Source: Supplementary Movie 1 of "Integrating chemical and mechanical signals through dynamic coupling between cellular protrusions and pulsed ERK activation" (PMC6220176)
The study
The authors image fluorescent biosensors in living cultured human and mouse cancer cells to study how Ras, PI3K and ERK signalling relate to each other and to cell shape changes at the subcellular level.

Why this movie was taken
It is part of the basic description of Ras activity at the cell surface facing the coverslip. SKOV3 (human ovarian cancer) cells, with no drug or added stimulus mentioned, express RBD-RFP, which is recruited to the membrane by active Ras, and Lyn-CFP, a general membrane marker. Imaging is by TIRF, which shows only the part of the cell close to the coverslip. Three stacked panels show the same field: top, RBD (grey); middle, Lyn (grey); bottom, RBD divided by Lyn (RBD:Lyn) in pseudocolour, with no colour scale printed (apparently dark blue/purple low, orange/yellow high). One frame every 90 s, clock 00:00:00 to 00:55:30 (h:min:s). Scale bar 10 µm.

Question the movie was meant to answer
How is the Ras sensor signal, relative to the membrane marker, distributed over the cell's basal surface, and does it change as the cell changes shape?

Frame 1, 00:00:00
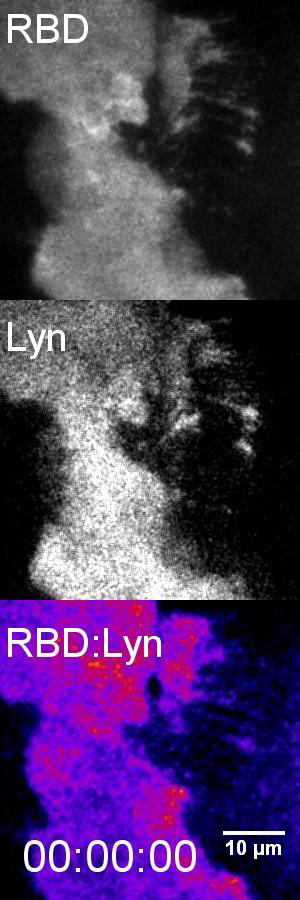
Ras is a membrane-anchored switch: exchange factors load it with GTP, GAPs turn it off, and active Ras recruits effectors such as Raf and PI3K that can feed into actin assembly. RBD-RFP binds active Ras, while lipid-anchored Lyn-CFP reports how much membrane lies near the coverslip. Their ratio therefore helps separate Ras activation from folded or closely apposed membrane, although unbound cytosolic RBD also adds signal. The experiment asks whether active Ras is patterned across the basal surface, and whether that pattern moves as the unstimulated cell changes shape.

At the start the SKOV3 cells are well spread, and Ras activity already looks uneven. RBD:Lyn is higher over much of the upper territory, in the lobe beside it and in patches along the lower cell margin. Lyn is not correspondingly enriched in those marginal patches, so extra membrane alone is unlikely to explain them. Conversely, the thin strands and spots beyond the lobe carry both RBD and Lyn but have a low ratio, so they are membrane without much Ras signal; they are probably retraction fibres or remnant adhesions. The upper and lower territories may be separate cells, in which case unequal sensor expression could explain part of their difference. One frame cannot show which margins are advancing.

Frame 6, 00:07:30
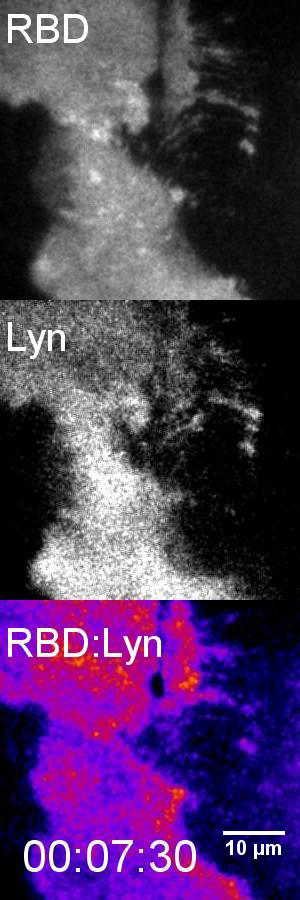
The lobe beside the upper territory is withdrawing its outer edge while its RBD:Lyn ratio rises. Over 7.5 min its upper part narrows to a strip, and strands carrying both RBD and Lyn stay outside the receding margin. That strengthens the retraction-fibre reading: the cell body probably pulls back while adhesions hold thin membrane tethers to the coverslip.

The ratio rise comes late and is strongest near the lobe's lower corner, where a long strand remains attached. Lyn dims in the lobe while RBD holds up better, so this could be Ras activation, but a thickening lobe with more cytosolic RBD near the coverslip would look similar. CFP bleaching may also contribute, since the upper territory's ratio rises too.

The lower cell keeps its high-ratio patch on the same stretch of margin, which barely moves. So here Ras signal can persist at a nearly stationary edge and is not confined to advancing ones.

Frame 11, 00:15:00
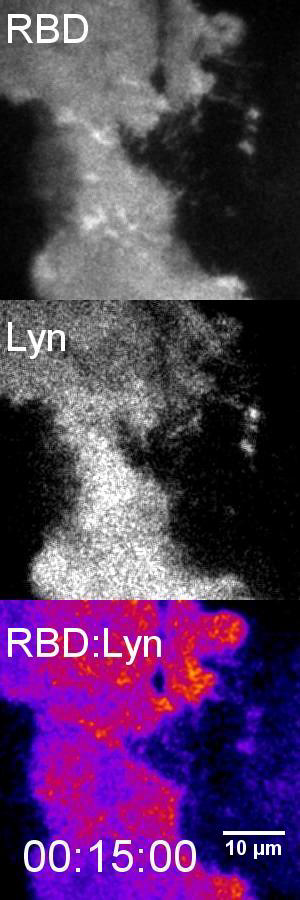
The lobe switches from withdrawing to protruding, with Ras signal increasing where it grows. Its upper outer edge is already moving forward by 9:00 and gains about 3 µm by 10:30. A bump then becomes pointed by 13:30 and rounds out by 15:00, almost 9 µm beyond the most withdrawn position. Renewed actin assembly probably drives this, although a bleb could also look rounded.

The order differs between sites. At the lower corner, high RBD:Lyn precedes the modest advance, then expands with it; in the upper protrusion, the ratio starts to rise as the edge moves and becomes strongest only once the bump is out. Ras activation could therefore reinforce protrusion rather than always trigger it. Lyn stays dim while RBD is bright in both places, arguing against folded membrane alone, but not against extra cytosolic RBD.

The long strand fades near the lobe, leaving low-ratio spots where it ended, as expected for membrane stranded on old adhesions. On the lower cell's margin, a small RBD-bright bulb withdraws by 9:00 and leaves fainter membrane behind, but the ratio just inside the margin does not fall. Ras signal can thus outlast a failed local protrusion.

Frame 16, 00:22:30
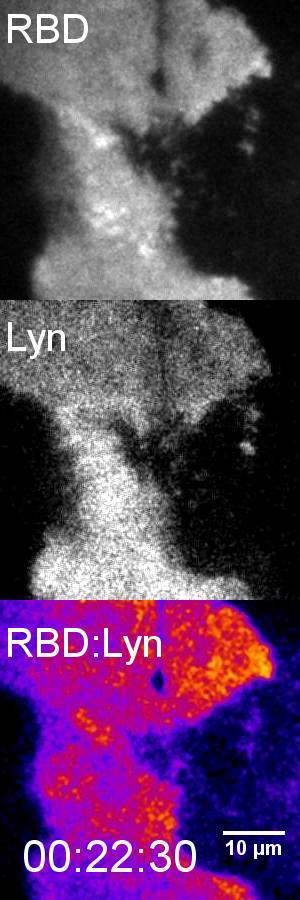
The lobe turns its two separate bumps into one broad protrusion, with Ras signal rising across the new sheet. A cleft still divides them at 18:00, but by 19:30 membrane has filled it. A tip then extends about 3 µm by 21:00 and almost stalls by 22:30. This broad, attached spreading fits an actin-driven lamellipodium better than a bleb.

RBD:Lyn peaks at the tip at 21:00, where only a thin, low-ratio spike projected at 19:30. At 90 s resolution, Ras activation and extension here are nearly simultaneous, so which leads remains unresolved. High ratio also extends well behind the edge and persists as the tip slows. Lyn partly recovers as the lobe reattaches while the ratio still rises, so membrane loss or CFP bleaching cannot be the whole explanation; thickness and cytosolic RBD remain possible contributors.

Meanwhile the upper territory lets go on the side opposite the lobe. Its margin there withdraws about 4 µm, and RBD, Lyn and their ratio all fall, so this side is losing contact with the coverslip as well as Ras signal. Since the lobe joins the upper territory, this is probably one cell polarising, with a Ras-rich front and a Ras-poor retracting rear.

The lower cell's mid-margin patch strengthens again without clear advance, so Ras signal can fluctuate there independently of net protrusion.

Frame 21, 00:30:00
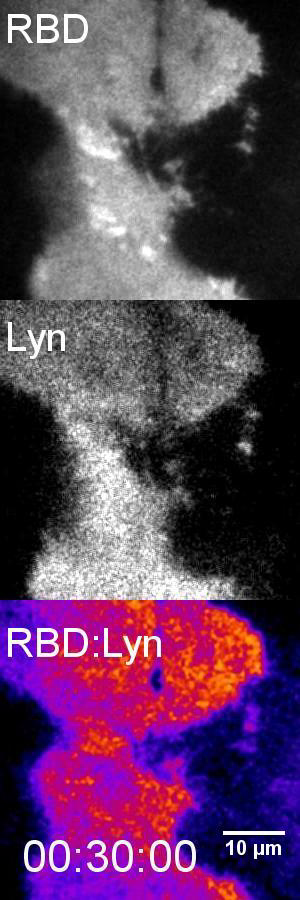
The lobe's protrusion stalls and reverses, with Ras signal fading at the tip as the edge pulls back. RBD:Lyn peaks at the tip at 24:00 as it rounds out by less than 1 µm. At 25:30 and 27:00 the tip ratio slips only to its 22:30 level; the outermost point holds, but the flank just below it is already withdrawing about 1 µm per frame. The clear loss comes at 28:30 to 30:00, while the tip itself retracts roughly 2 µm. Loss of signal and withdrawal thus overlap, and weakening adhesion could cause both. In stimulated fibroblasts, edge retraction goes with loss of the lamellipodial actin network (PMC4766498), which may be happening here. Signal stays high farther back, so Ras is not simply switched off throughout the lobe.

The lower cell's high-ratio margin puts out a narrow projection of about 2.5 µm at 24:00. Its RBD and ratio keep climbing until 28:30 while it hardly lengthens, again suggesting that Ras signal builds after extension. A second, weaker loop grows above it.

Behind the margin, RBD-bright patches intensify and last for minutes. In the interior patch RBD exceeds its surroundings by at least a third and Lyn by only about a sixth, so extra membrane probably explains part of it but not all. At the neck, Lyn also becomes about a quarter brighter than its surroundings by the end of this interval, so overlapping or closely attached membrane contributes there.

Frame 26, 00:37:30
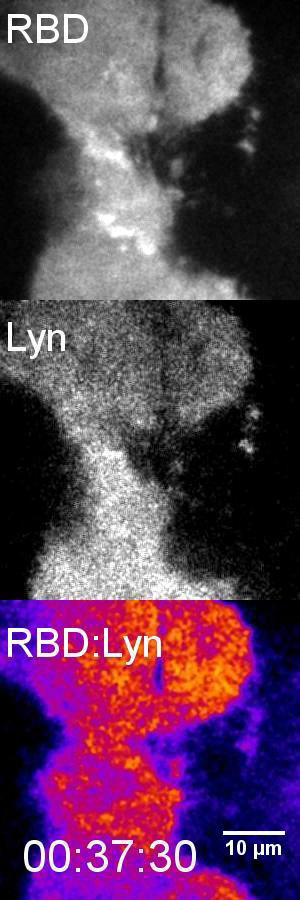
The lobe finishes its retraction and starts to re-extend, with Ras signal high just behind the edge. At 31:30 the high RBD:Lyn zone has left the rim while thin spikes remain there, probably retraction fibres. The margin withdraws 2 to 3 µm, mostly by 33:00, then slows. The interior ratio stays high and even strengthens, so a high signal across the lobe is not enough to hold its edge out. The high-ratio zone extends toward the lower flank by 36:00, and at 37:30 the outer margin moves forward about 1 µm, too briefly to call sustained protrusion.

In the lobe's interior RBD barely changes while Lyn dims by about a tenth, but Lyn is brighter near the rim. Most of the interior ratio rise therefore reflects less Lyn, through basal membrane lifting or CFP bleaching, rather than new Ras activation.

The upper territory's opposite margin keeps withdrawing, by another 2 µm or so, even while the lobe has pulled back. Front and rear are thus not moving in strict step.

The lower cell's moderate-ratio projection collapses into stranded spots, while the high-ratio margin beside it rounds out and persists. Its interior RBD patches lengthen and partly merge, with Lyn only modestly raised in the same places, supporting lasting domains whose nature remains unclear.

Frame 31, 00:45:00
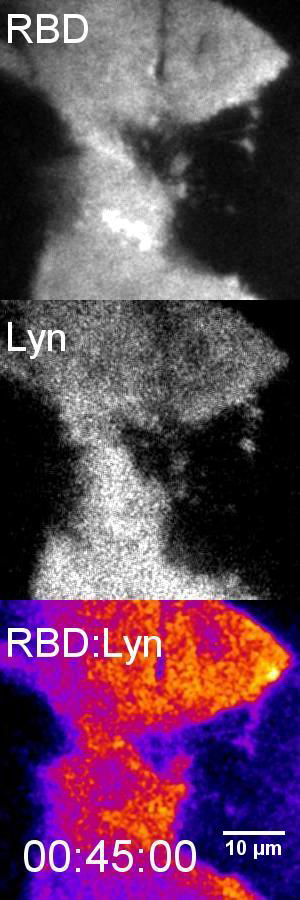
The lobe launches its fastest protrusion yet, and its Ras signal concentrates at the new tip mainly after the advance. A slight point forms by 39:00 without a matching rim hotspot; by 40:30 the tip has moved about 5 µm, then almost stops. Its first sheet encloses a low-ratio gap, which fills by 42:00 as the tip consolidates, and the lower flank then spreads forward. Actin assembly probably drives this, with membrane ruffling or patchy contact explaining the gap.

RBD:Lyn keeps climbing at the nearly stationary tip and narrows to an intense spot on its lower side by 45:00. Active Ras may therefore stabilise or broaden a protrusion rather than set its speed, although the interior was already Ras-rich and a brief trigger could fall between frames. RBD itself brightens at the tip while Lyn remains modest, so falling Lyn alone cannot explain the hotspot; thickness still could contribute.

The lower cell's interior RBD patch persists while the neck patch fades, so these domains change independently.

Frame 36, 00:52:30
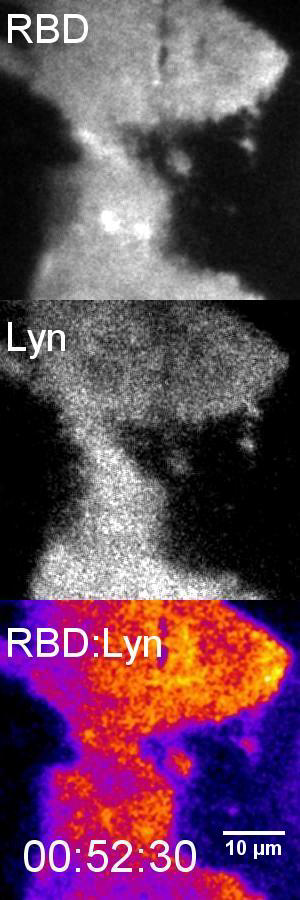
The lobe pivots around a nearly stationary tip, with Ras signal concentrated on the tip's lower side. The tip moves by less than 1 µm, but its upper flank draws back about 2 µm between 46:30 and 52:30. Its lower flank fills out at 46:30 and steps forward by almost another 2 µm between 51:00 and 52:30, turning a sharp point into a blunt front. The advance thus comes on the side that already carried the hotspot, so here Ras signal precedes local growth.

The hotspot spreads along both flanks at 46:30, tightens at 48:00, dims at 49:30 and recovers by 51:00. The brief dip brings no tip withdrawal, so Ras signal and edge position are not tightly coupled at this time scale. A stalled tip may reflect a balance between actin assembly and retrograde flow, as proposed for stalled fibroblast edges (PMC4766498).

The RBD-poor cleft between the lobe and the upper territory partly fills with RBD while its Lyn hardly changes. Membrane was already there, so more cytosolic RBD as the lobe thickens could explain this as well as Ras activation. It also fits the two being parts of one cell.

Outside the lower cell's rounded margin, a membrane spot gains ratio unevenly, through more RBD rather than less Lyn. Stranded membrane may therefore not always stay Ras-poor. The cell's interior RBD patch breaks into two smaller foci by 49:30, and the neck patch brightens again; both are long-lived but remodel.

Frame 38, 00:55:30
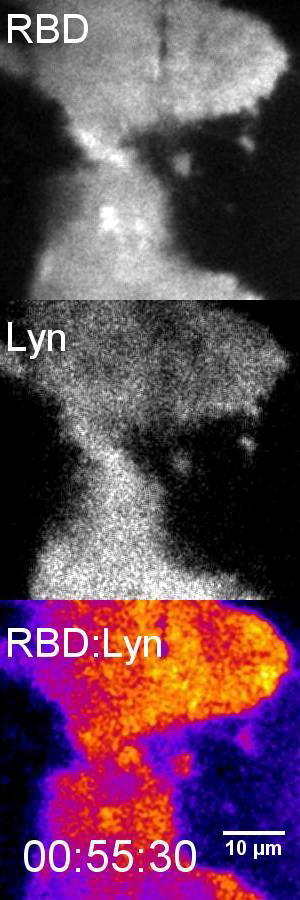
The lobe broadens its front without lengthening it, and Ras signal spreads into the newly extended shoulder. The tip barely moves, but the upper flank, which had been drawing back, pushes out about 2.5 µm, almost entirely between 54:00 and 55:30, and regains its lost ground. At 54:00 RBD:Lyn was strongest on the tip's opposite, lower side; the shoulder becomes Ras-rich only as it fills out. So, unlike the lower flank's earlier advance, this one did not start where Ras signal was strongest. Ras signal may reinforce or widen an actin-driven front rather than choose its site, although a trigger shorter than 90 s would be missed.

The RBD-bright neck patch persists, with Lyn about a third brighter than its surroundings and only a small excess in ratio. Overlapping or closely attached membrane is therefore the simpler reading of most of it. In the lower cell, one of the two interior foci fades while the other persists, confirming independent remodelling; RBD there still exceeds its surroundings more than Lyn does. The stranded membrane spot keeps its RBD and roughly holds its raised ratio, within the fluctuations seen before.

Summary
Ras is a membrane switch whose GTP-bound form recruits RBD and can feed into actin assembly through effectors such as PI3K. In these unstimulated SKOV3 cells, Ras signal is uneven from the start and becomes more polarised. The lobe beside the upper territory withdraws until about 7:30, leaving membrane strands, then protrudes from 9:00 to 24:00 as RBD:Lyn rises across the new sheet. Its edge retracts from 25:30 on the flank and about 28:30 at the tip, mostly until 33:00, as the tip ratio falls. It surges about 5 µm by 40:30, and its tip hotspot then intensifies until 45:00 while the tip barely moves. The front later pivots: its upper flank recedes as its lower flank advances, then an upper shoulder extends between 54:00 and 55:30. Meanwhile the opposite margin of the upper territory withdraws from about 15:00, losing RBD, Lyn and ratio. The lobe and upper territory are probably one cell with a Ras-rich front and a Ras-poor rear. The lower cell keeps a fluctuating Ras-rich margin and long-lived interior RBD patches. Actin-driven spreading opposed by contraction probably explains the cycles, but neither was imaged.

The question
The movie answers this partly. RBD:Lyn is patterned: high across the spread lobe and often highest at its front (15:00, 45:00, 55:30), along part of the lower cell's margin and in interior patches, and low in the retracting rear and over most stranded membrane. In companion recordings of SKOV3 cells the PI3K sensor is likewise high over growing fronts and well behind the edge, and low over other membrane. The pattern changes with shape, rising during spreading (9:00–24:00) and falling at the tip during retraction (28:30–31:30). The coupling is loose: the signal persists at stationary margins, stays high inside the retracting lobe (31:30–33:00), and peaks after the fastest advance (40:30–45:00). Over the whole movie the lobe's inner part gains about 80% in RBD with Lyn nearly flat, so its ratio rise is not a bleaching effect. In the upper territory's interior RBD is nearly flat and Lyn falls by over a quarter, so the smaller rise there is mostly Lyn loss. Cause and effect remain unresolved at 90 s intervals, and thickness and cytosolic RBD still limit the ratio's reading as Ras activity.

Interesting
1. Interior RBD patches in the lower cell and at the neck last many minutes, merging, splitting and fading independently (15:00–55:30). In the lower cell RBD exceeds its surroundings by about a third and Lyn by only 15–20%, though both displays clip, so a Ras domain on extra membrane is possible. At the neck Lyn is also a quarter to a third brighter from about 27:00, which favours membrane overlap. Confidence is moderate that they are long-lived, low that they are Ras domains. Broad PI3K-sensor flashes in a latrunculin-treated SKOV3 cell (companion movie) shift within minutes and look unlike these compact patches. Test with a Ras-binding-dead RBD and labelled Ras.

2. The lobe's hotspot and the lower cell's projection both gain Ras signal after extending, and signal fades as edges withdraw. Ras may sustain fronts more than start them, yet the lower flank advanced at 52:30 beside an existing hotspot. In Dictyostelium, Ras excitation does not need actin, but actin is proposed to stabilise Ras-rich domains (PMC6432713), so the support could run from cytoskeleton to Ras. Confidence is low to moderate, from few cycles in one lobe. Test with second-scale imaging, an actin marker and local optogenetic Ras activation or inhibition.

3. Stranded membrane is mostly Ras-poor, but a spot beside the lower cell gains ratio by 52:30 and roughly holds it, and one beyond the lobe rises more weakly. The gain comes from RBD, not from falling Lyn. They may retain active Ras, or stray light from the brighter cells may contribute. Confidence is low. Test with a non-binding RBD control and bleaching RBD in the spot to see whether it recovers.

